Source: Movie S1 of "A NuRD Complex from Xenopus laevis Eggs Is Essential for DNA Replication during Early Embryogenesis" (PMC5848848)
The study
NuRD is a multisubunit complex that remodels nucleosomes and deacetylates histones. The authors study the NuRD present in frog eggs and ask whether it has a role in DNA replication and development around the mid-blastula transition.

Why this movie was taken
To test NuRD in living embryos, antisera against two subunits were injected into the animal pole at the 1-cell stage (65 ng serum protein per embryo). Antibodies were used because maternally deposited NuRD proteins are long-lived. After a title card, four columns from left to right show: uninjected control; anti-HDACm (maternal histone deacetylase); anti-RBBP4/p48 (histone-binding subunit); non-specific control serum. The three rows are replicates. Whole embryos are seen through a dissecting microscope with a colour camera; no fluorescent marker is described. One image every 3 min, 300 frames, 15 h in total, played at 10 frames per second. No clock is visible in the frames supplied; scale is not given.

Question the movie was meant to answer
Does injecting antiserum against either NuRD subunit change how the embryos develop compared with the two controls, and if so, when and how?

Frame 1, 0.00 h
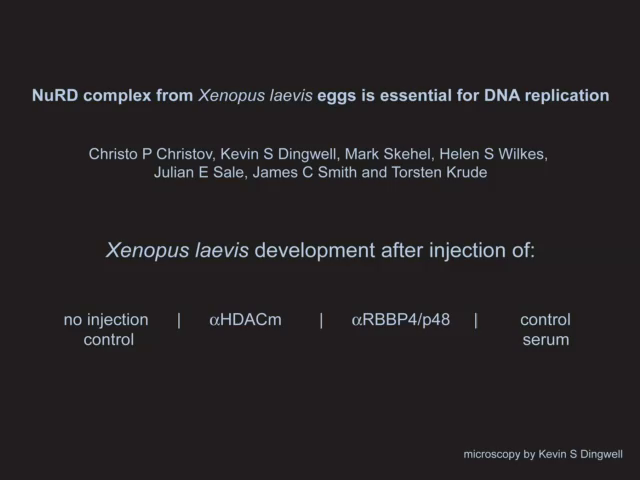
The system is the early frog embryo, a single large cell that runs its first divisions almost entirely on proteins and RNAs stored in the egg. In *Xenopus*, about twelve rapid, near-synchronous cleavages alternate DNA replication and mitosis with almost no gap phases and little transcription. At the mid-blastula transition, cycles lengthen, lose synchrony and gain checkpoints, zygotic transcription rises strongly, and gastrulation follows. Each short S phase must copy the whole genome in chromatin assembled from maternal histones. NuRD could matter here because it slides nucleosomes and deacetylates histones; HDACm supplies the deacetylase activity and RBBP4/p48 binds histones.

Antibodies against these subunits should act on stored protein that blocking new synthesis would leave intact. RBBP4 also serves other chromatin complexes, including the CAF-1 histone chaperone, and HDACm is probably shared too, so a defect common to both antisera would point to NuRD more strongly than either alone. Control serum tests for harm from injection and serum protein; uninjected siblings set the normal timetable.

No embryo is visible yet: this frame is a title card naming the four treatments, so the embryos' starting stage cannot be judged. The card also states the authors' conclusion about replication, which is not evidence from this movie.

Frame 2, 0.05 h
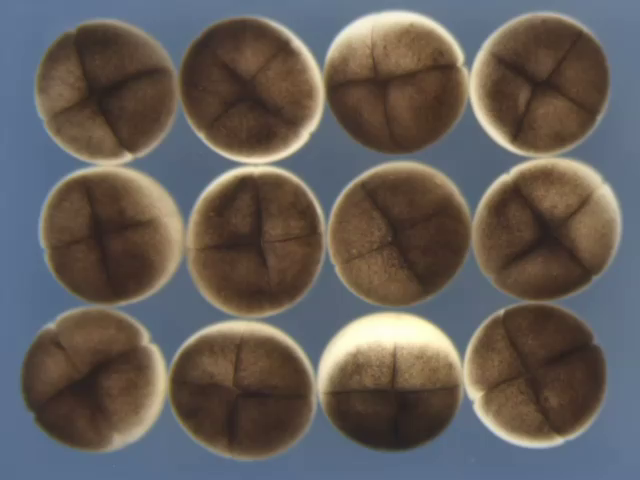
All twelve embryos are at the four-cell stage, so the stored division machinery has already driven two rounds of cleavage under every treatment. Two furrows cross near the animal pole at roughly right angles, dividing the pigmented cap into four large blastomeres. In several embryos one furrow is fainter, probably the newer second cleavage still deepening. Paler blastomere pairs in some probably mark the future dorsal side, where pigment is usually lighter. One anti-RBBP4 embryo shows much of its pale, yolky vegetal half, which is most simply explained by tilt.

Neither antiserum has visibly blocked cytokinesis or set its embryos behind the controls. That does not show that DNA replication is normal. Antibody may need time to spread and bind its target, and how early a replication defect would show is disputed in other work: embryos soaked in replication inhibitors kept cleaving, but injected aphidicolin robustly blocked the early cycles, probably because tight cell junctions keep soaked drugs out (PMC5505860). A strong replication defect could therefore slow or stop the very next cleavages, while a partial one could stay hidden for several cycles.

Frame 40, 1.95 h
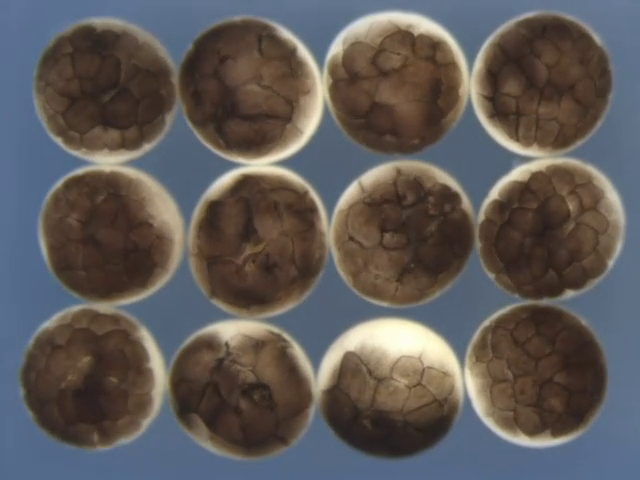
The control embryos keep to the rapid maternal cleavage programme, while both NuRD antisera disrupt it from the next cleavages onward, well before the mid-blastula transition. Control furrows come in bursts about every half hour: the third cleavage, which separates the pigmented cells from the vegetal ones, at 0.25 to 0.4 h, the fourth at 0.75 to 0.9 h and the sixth at 1.7 to 1.9 h. By 1.95 h both control groups have many small, fairly even cells, so injection and serum protein are tolerated, though two control-serum embryos run about 0.1 h late.

All three anti-HDACm embryos are already late at the third cleavage, near 0.5 h, and later at the fourth, near 1.1 h. They now carry large, unequal cells, incomplete furrows and pale tears, probably poorly pigmented new membrane or inner cytoplasm. Anti-RBBP4 embryos start closer to the control-serum timetable, but by 1.95 h two mix small or ragged cells with large undivided areas. In the top one, boundaries made by 1.2 to 1.4 h fade by 2.0 h, so some of its large area probably comes from furrows that regressed. The tilted embryo has neater cells on its visible pale side.

The oscillator thus runs slowly and furrows form or hold poorly. Unreplicated DNA could delay cycles and obstruct furrows, but direct spindle or cortical damage remains possible, and DNA is not visible. The shared phenotype favours NuRD, though both subunits may serve other complexes.

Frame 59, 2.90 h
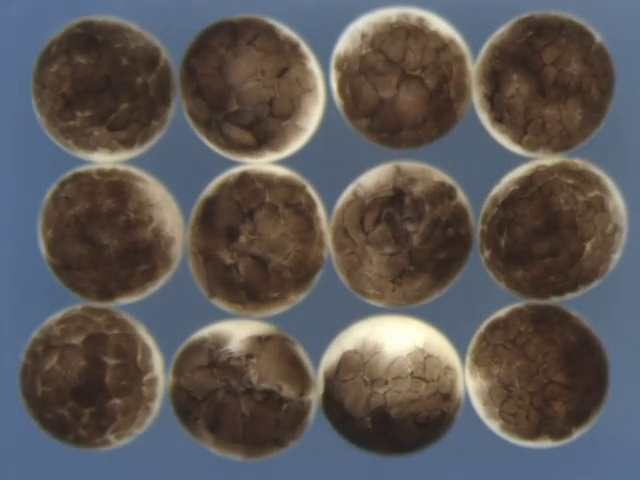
The cleavage oscillator is still running under every treatment, but in the antiserum embryos it no longer divides the cytoplasm evenly. Both control groups have cut their animal caps into distinctly smaller cells. By a rough count of cycles they probably remain short of the mid-blastula transition, so this gap still arises under maternal control.

Anti-HDACm embryos add some boundaries but keep large blastomeres beside small ones; in one, a pale cleft lengthens across the cap to its edge. One anti-RBBP4 embryo subdivides part of its large undivided area, the tilted one splits its visible paler cells into smaller ones, and the third rearranges into folded, sunken cells near the animal pole. The injured cells are therefore slow or uneven rather than arrested, perhaps because antibody delivered at the animal pole is inherited unequally.

Pale borders now appear between control cells too, so paleness alone is not evidence of the tearing suggested earlier. Whether missing furrows follow failed replication remains untested here.

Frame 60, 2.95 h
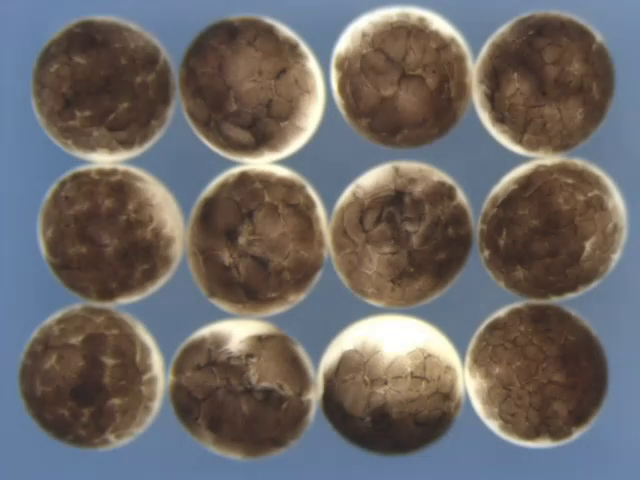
The blastomeres are moving through one phase of a cleavage cycle: three minutes is only about a tenth of the half-hour cycle that the control furrow bursts show. In the middle uninjected embryo, pale lines and star-shaped points continue to sharpen where cells meet. New, poorly pigmented membrane is probably being exposed as furrows deepen or neighbouring cells change shape. Illumination also brightens at this moment, which exaggerates pale borders everywhere, so only changes that survive correction for it are read here.

The antiserum embryos also remain active. In the folded anti-RBBP4 embryo, a pale three-way junction that was just visible at 2.90 h becomes distinct below the sunken cells. The tilted one shows no new divisions; its visible partitions were already there. In the most damaged anti-HDACm embryo the pale edge of the cleft is essentially unchanged, and its large blastomere stays undivided.

Cortical change therefore persists, consistent with a running oscillator. The contrast between treatments is unchanged, and so short an interval cannot show whether DNA has replicated.

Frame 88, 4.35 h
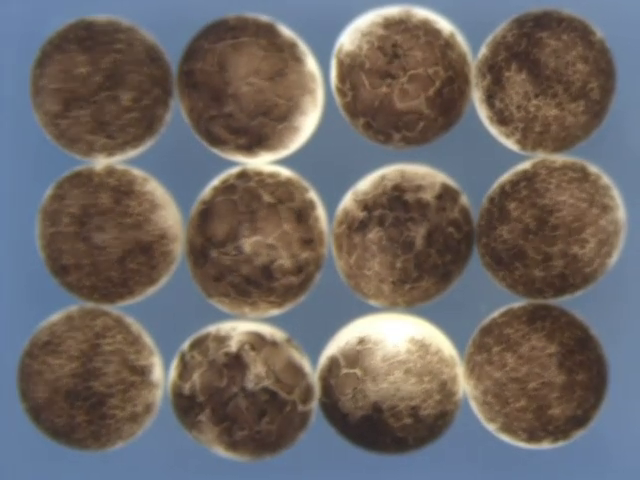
The embryos diverge further as the controls near the mid-blastula transition, judging by elapsed cycles: cleavage has cut their caps into a fine mesh of small cells by 4.1 h, though blur hides cell outlines at 4.35 h.

Under both antisera, some large blastomeres barely subdivide over almost an hour and a half, roughly three normal cycles. Those cells now look arrested in cytokinesis, which corrects my earlier "slow rather than arrested". In two anti-HDACm embryos, and most of all in the one with the long cleft, pale borders widen around big rounded cells, probably because neighbours are separating and exposing unpigmented membrane.

The tilted anti-RBBP4 embryo is the most telling. One flank keeps large cells while the other divides to a near-control mesh in shared cytoplasmic age and temperature. That mosaic supports unequal inheritance of antibody, and the folded embryo also recovers many smaller cells. Whether the arrested cells still cycle their nuclei, or hold unreplicated DNA, cannot be seen.

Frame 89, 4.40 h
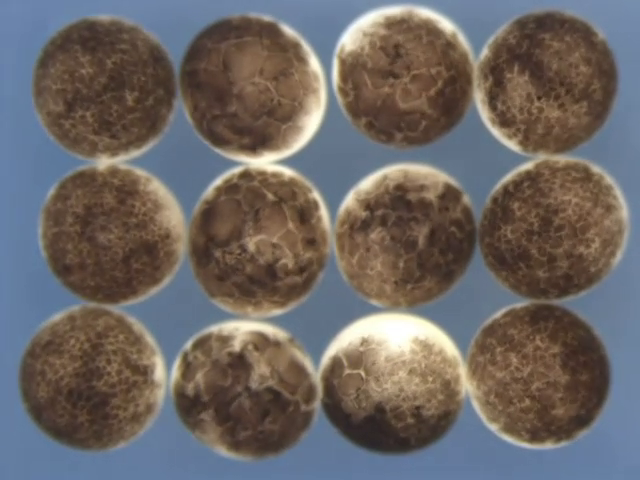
The blastomeres show no clear new division in these three minutes. Cell outlines that were blurred at 4.35 h are now readable, so most of the apparent change is focus or motion, but it allows a better measure of the defect. Control caps are continuous sheets of small cells, whereas the largest anti-HDACm blastomeres are perhaps four or five times wider. By surface area, that is roughly four missed cleavages, consistent with failure beginning by about 2 h.

Many of these large cells still fit together as polygons with thin, continuous borders, so adhesion and cortical tension persist. My earlier suggestion of widening borders and cell separation therefore holds, at most, for the most damaged embryo. Another anti-HDACm embryo has a ragged patch of tiny profiles beside its giant cells, perhaps fragmented cytoplasm or irregular division.

If the giant cells have few genomes, their low DNA-to-cytoplasm ratio would probably delay the mid-blastula transition, though DNA content is not visible.

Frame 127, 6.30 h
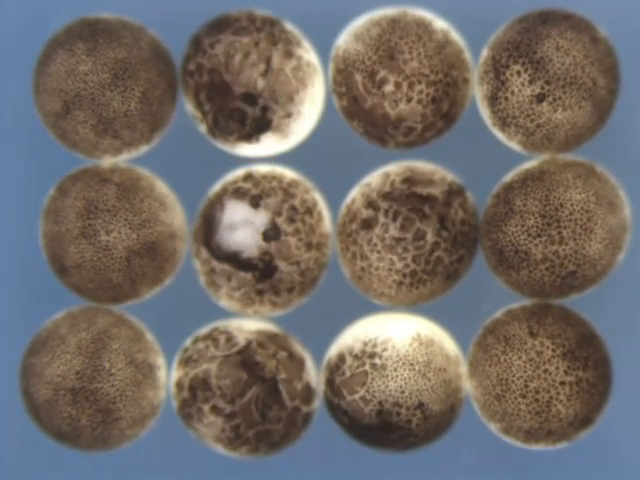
The controls have probably entered the mid-blastula transition. In the uninjected embryos the furrow bursts, about half an hour apart until the twelfth cleavage near 4.6 h, then space out to 0.6 to 0.7 h and fade, as expected when cycles lengthen and lose synchrony, and their mesh changes little after about 5.65 h. Control-serum cells are coarser and still becoming finer, so injection or serum is not wholly neutral but costs perhaps a cycle. The top control-serum embryo also gains a dark spot from about 4.2 h.

The giant anti-HDACm blastomeres fail rather than catch up, and contraction comes before rupture. In the middle replicate a giant cell stays undivided until 5.65 h, wrinkles and darkens from 5.75 h, a neighbour shrinks to a dark disc within three minutes at 5.95 h, and a white, yolky mass then opens between the gathered pigment and enlarges to 6.30 h. The top replicate's giant cells darken abruptly at 5.85 h and then lose their outlines; the bottom one begins to darken by 6.30 h. Active cortical contraction makes passive bursting alone unlikely. A death programme is plausible: in other work, embryos with damaged DNA or blocked replication or protein synthesis dissociate by maternally prepared apoptosis around this transition or at early gastrula (PMC2733083). Dying frog eggs can also contract and whiten within minutes without caspases (PMC11121189), so necrosis remains possible.

Anti-RBBP4 embryos mostly resume dividing, leaving a few large cells, so "arrested" was too strong for them. Weaker or diluted antibody could explain the difference.

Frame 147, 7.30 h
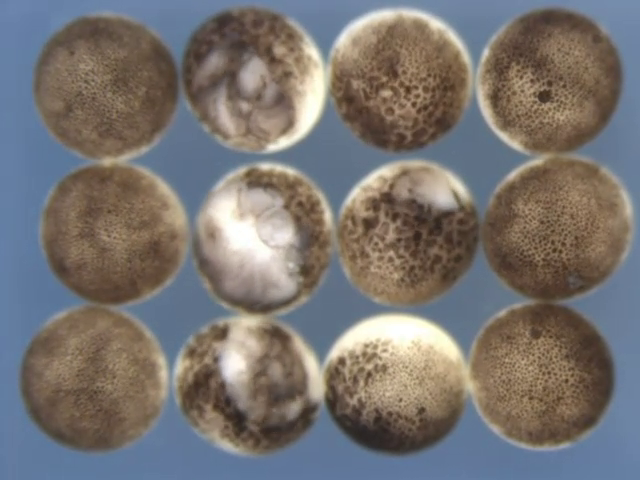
The anti-HDACm embryos now fail one after another. In the middle replicate the white area grows steadily from about a quarter of the cap at 6.45 h to about two-thirds by 7.15 h; the bottom one opens by 6.60 h, and the top one pales more gradually from about 6.4 h. Pigment gathers into a dark patch before white material appears beside it, which suggests that the cortex contracts, as in other dying frog cells, and pulls pigment off the yolky cytoplasm. Smooth, rounded lobes with clear edges lie within the pale areas, so some are probably swollen cells or membrane-bound fragments, and simple lysis is not the whole story. Smaller neighbours keep their outlines, so failure is local.

One anti-RBBP4 embryo follows the same sequence, darkening by 6.80 h and bulging white by 6.95 h, so resumed division did not rescue it, and the two antisera share a late outcome too. In the tilted one, the conspicuous giant cell does not divide: it shrinks between about 6.45 and 6.80 h to a dark clump of pigment at one end, and its neighbours close over the space without a visible breach. Contraction of an oversized cell therefore need not open the sheet when finely divided cells surround it. The top anti-RBBP4 embryo stays intact.

Control sheets hold. All three control-serum embryos now show dark spots, and a tiny one appears in the top uninjected embryo, perhaps a few failing cells. In other work, scattered apoptotic cells also appear in normal embryos from about this stage (PMC2733083).

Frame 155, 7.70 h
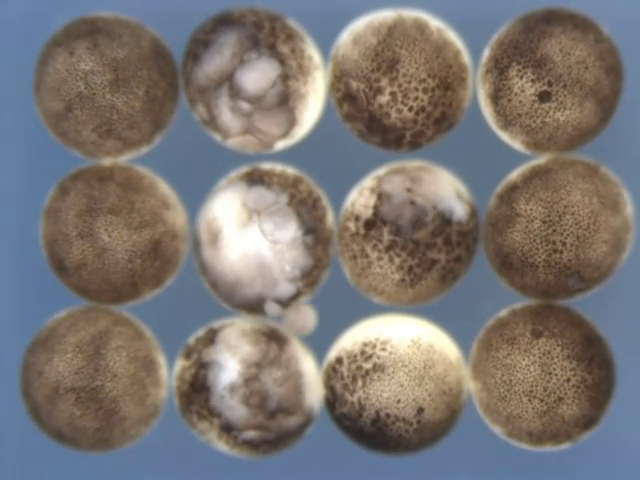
The damaged anti-HDACm embryos are now coming apart as bodies, and the middle replicate begins to lose material. A pale bead appears at its margin by 7.35 h, pushes outside by 7.45 h and rounds up by 7.65 h to roughly a quarter of the embryo's width, with a smaller lobe following by 7.70 h. The smooth edge suggests a membrane-bound giant cell or cytoplasmic fragment, not freely dispersing lysate. Pressure probably drives it through a gap in the vitelline envelope, perhaps the injection site: cells that lose their epithelial seal swell in dilute medium.

In the top replicate the pale lobes become rounder and more distinct, consistent with swelling and lost adhesion, while the bottom one's exposed area breaks into a mottled mass. The failing anti-RBBP4 embryo widens its pale patch into neighbouring cells, so damage spreads from the first breach.

Control sheets, including the dark spot, and the tilted anti-RBBP4 embryo are essentially unchanged, which argues against a general culture problem.

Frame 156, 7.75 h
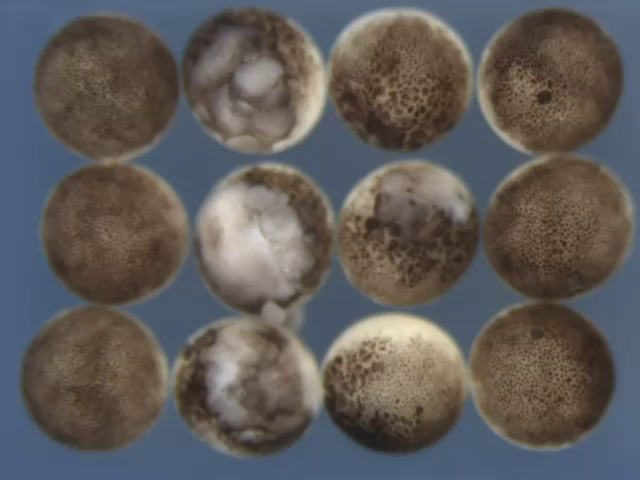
The middle anti-HDACm embryo keeps losing integrity, and its extruded material is not stable. The large bead outside it fades within three minutes from a sharp, opaque ball to a faint, smaller remnant, while the neighbouring lobe stays sharp, enlarges and becomes more angular. The bead probably burst and released its yolk, as an unprotected cell or fragment swelling in dilute medium could, though slipping behind the embryo would look similar. If it burst, its membrane gave only brief protection, and loss of adhesion and lysis are successive stages rather than alternatives. Inside this embryo, the rounded pale cells keep their boundaries; they only look softer because illumination drops, so internal cells are more stable than those outside the envelope.

The other antiserum embryos and both control groups keep their organisation. Rapid disintegration is therefore local, and the tilted anti-RBBP4 embryo remains a stable mosaic of coarse and fine cells.

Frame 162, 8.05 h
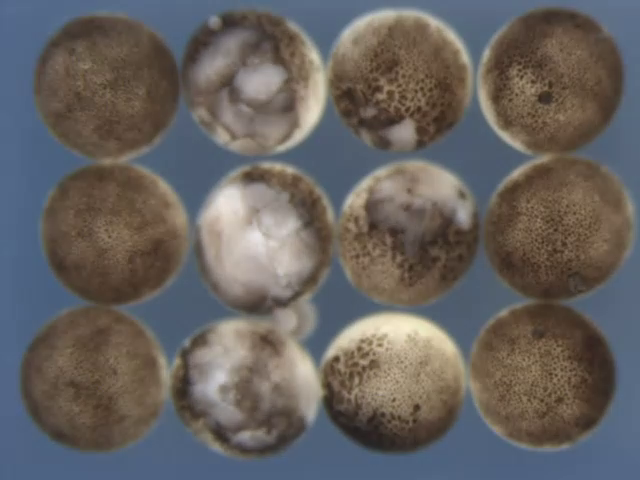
A second anti-RBBP4 embryo, the top replicate, now fails. Its coarse, darkly pigmented cells open near the edge of the visible cap by 7.80 to 7.85 h, and a pale lobe bulges out and enlarges by 8.05 h. The breach lies among undersubdivided cells, again linking missed cleavages to later loss of integrity. In the middle replicate the exposed area also extends into neighbouring cells, so only the tilted embryo remains intact.

The middle anti-HDACm embryo extrudes material in pulses through what looks like one gap. The lobe seen earlier moves out and rounds up by 7.85 to 7.90 h; a new bead emerges behind it at 7.90 h, swells and follows by 8.05 h. Sustained internal pressure probably drives this. As the new bead emerges, the older one again loses its opacity within three minutes, at 7.95 h, leaving a soft disc that then broadens. Repeated, abrupt fading of the outer bead while its neighbour stays sharp supports membrane failure followed by a spreading yolk cloud, more than a focus change. The top anti-HDACm embryo releases a small bead after 7.90 h.

Control sheets hold, so failure still tracks both antisera.

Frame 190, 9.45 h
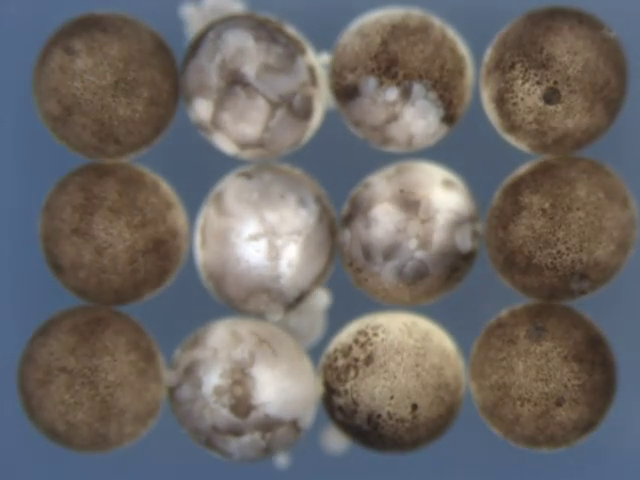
Once a breach opens, failure spreads beyond the giant cells. In the middle anti-HDACm embryo the pigmented rim of smaller cells disappears progressively, and rounded pale cells lose their outlines to a smooth white mass by 9.45 h. My earlier reading that failure stays local was therefore too narrow: cells that divided further probably die or detach as bystanders once the epithelial seal is lost. The top anti-HDACm embryo extrudes repeated beads that build a cloud from about 8.10 h, yet still shows large, sharply bordered pale cells, so lysis is incomplete. The bottom one sheds rounded bodies too, the first reaching its margin at 8.55 h and lying outside by 8.75 h, so all three now lose material.

In the top anti-RBBP4 embryo two breaches merge by about 9.05 h. One side keeps a broad, smooth pale area, while the other breaks into many rounded bodies, consistent with lost adhesion or apoptotic fragmentation. The middle replicate's breach sweeps across most of its cap.

The tilted embryo stays closed, and its coarse flank becomes less distinct. Control sheets also remain continuous. In these caps and in the surviving top anti-RBBP4 cap the pale borders between cells fade, so cell size can no longer be read; smaller cells, tighter junctions or defocus could each do this. Gastrulation could be beginning on the controls' hidden vegetal side, but this view cannot show it.

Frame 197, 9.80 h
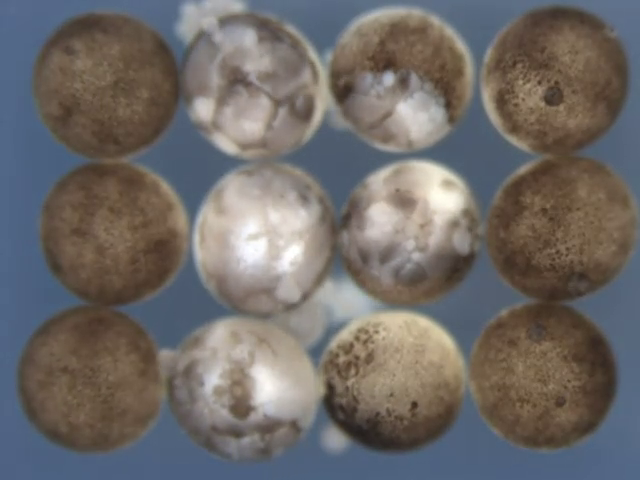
The anti-HDACm embryos keep expelling cells or cell fragments in bursts. In the middle replicate, the bead at the margin is gone by 9.65 h, when a pale body becomes visible just inside and enlarges to 9.80 h; a fresh cluster appears outside by 9.70 h and spreads into a diffuse cloud. Sustained pressure within the vitelline envelope, with membranes failing once outside, would explain this sequence. In the top replicate, a round body lies over the large cells at 9.70 to 9.75 h, then is gone as pale material appears outside nearby, so loose fragments probably drift beneath the envelope before escaping.

The top anti-RBBP4 embryo continues to fragment along one side of its breach, where rounded bodies become smaller, more numerous and more sharply outlined, while broad, smooth pale cells persist on the other side. Dissociation of many small cells and apoptotic fragmentation both remain possible on the granular side; the smooth side shows that oversized cells can stay whole for more than an hour after exposure.

The tilted embryo and control sheets remain closed and nearly unchanged, so sibling embryos in the same dish still hold their epithelial seal.

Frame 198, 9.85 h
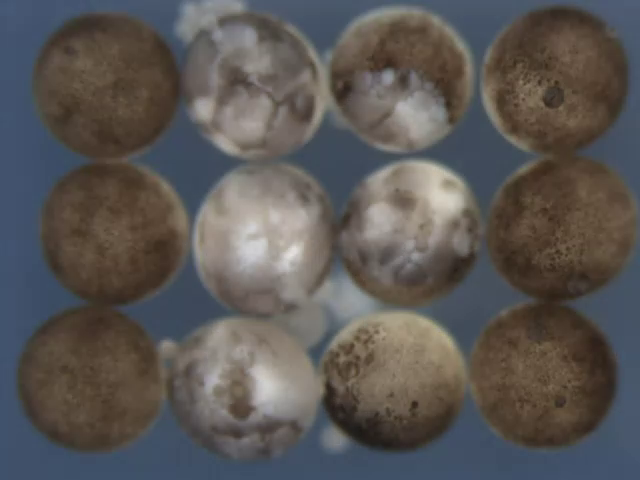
The middle anti-HDACm embryo continues its pulsed loss of material. The sharply edged pale body just inside its margin loses its outline within three minutes and becomes a soft, pale streak reaching toward the material already outside. A cell or fragment is probably being squeezed through the same gap and deforming or bursting as it goes, although movement out of focus could look similar. The larger cloud outside stays in place, so the escape may be only partly complete.

The top anti-HDACm embryo keeps its large, bordered cells, so lysis there remains slower than cell detachment. The breaches in both failing anti-RBBP4 embryos do not measurably advance, and the tilted one stays closed with its dark, coarse flank still distinct. Control sheets are unchanged beyond dimmer illumination. Extrusion is thus episodic within minutes, whereas breaches spread over tens of minutes to hours.

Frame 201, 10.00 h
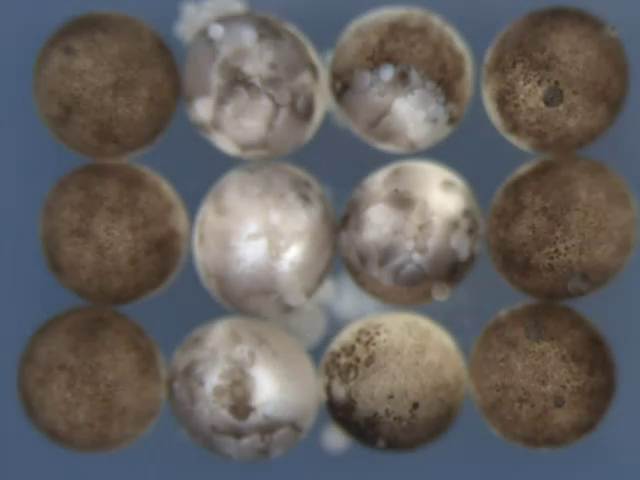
The tilted anti-RBBP4 embryo, the last antiserum embryo still closed, probably begins to fail. A pale patch emerges within its dark, coarse flank from about 9.90 h and is distinct by 10.00 h, while its finely divided flank stays continuous. If this is a breach, it starts among the cells that missed cleavages, as in its siblings, so the stable mosaic I described earlier only delayed the loss. Pigment withdrawal without rupture could look similar this early.

The middle anti-RBBP4 embryo now sheds a body too. It appears over the pigmented rim at 9.90 h, is larger and round by 9.95 h, and reaches the margin by 10.00 h, consistent with a swelling cell or fragment. In the middle anti-HDACm embryo, the pale streak rounds up again at its tip, so it was probably squeezed or defocused rather than burst. The bottom anti-HDACm embryo loses its marginal bead within three minutes, by bursting or drifting away.

Control sheets remain continuous.

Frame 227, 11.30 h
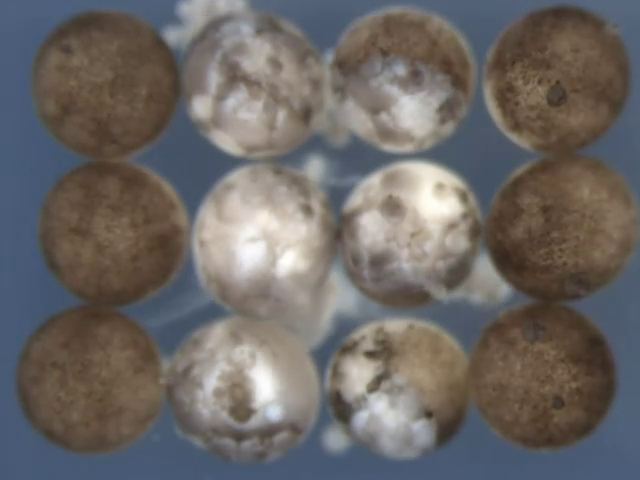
The tilted anti-RBBP4 embryo has now clearly ruptured, so all six antiserum embryos have lost epithelial integrity while all six controls hold. Its pale patch was therefore an early breach, not just pigment withdrawal. A second opening appears as a small bead at the edge of the dark, coarse flank by 10.05 h and bulges out as rounded white cells or fragments. Exposure grows fastest between about 10.3 and 10.7 h, by some 3% of the central cap every three minutes, then at less than half that rate, and reaches about 44% at 11.30 h. Between the openings the coarse cells contract into dark rings and then clumps as they nearly join. Most of the finely divided flank stays continuous, so bystander loss is not immediate; earlier cleavage failure still predicts where this embryo breaks. Its late rupture could reflect a lower effective antibody dose.

The middle anti-RBBP4 embryo's shed material becomes a stringy plume by 10.85 h, suggesting that cells lyse outside the envelope. The middle anti-HDACm embryo also extrudes a broadening stream. The controls' closed caps support survival, but gastrulation remains hidden from this view.

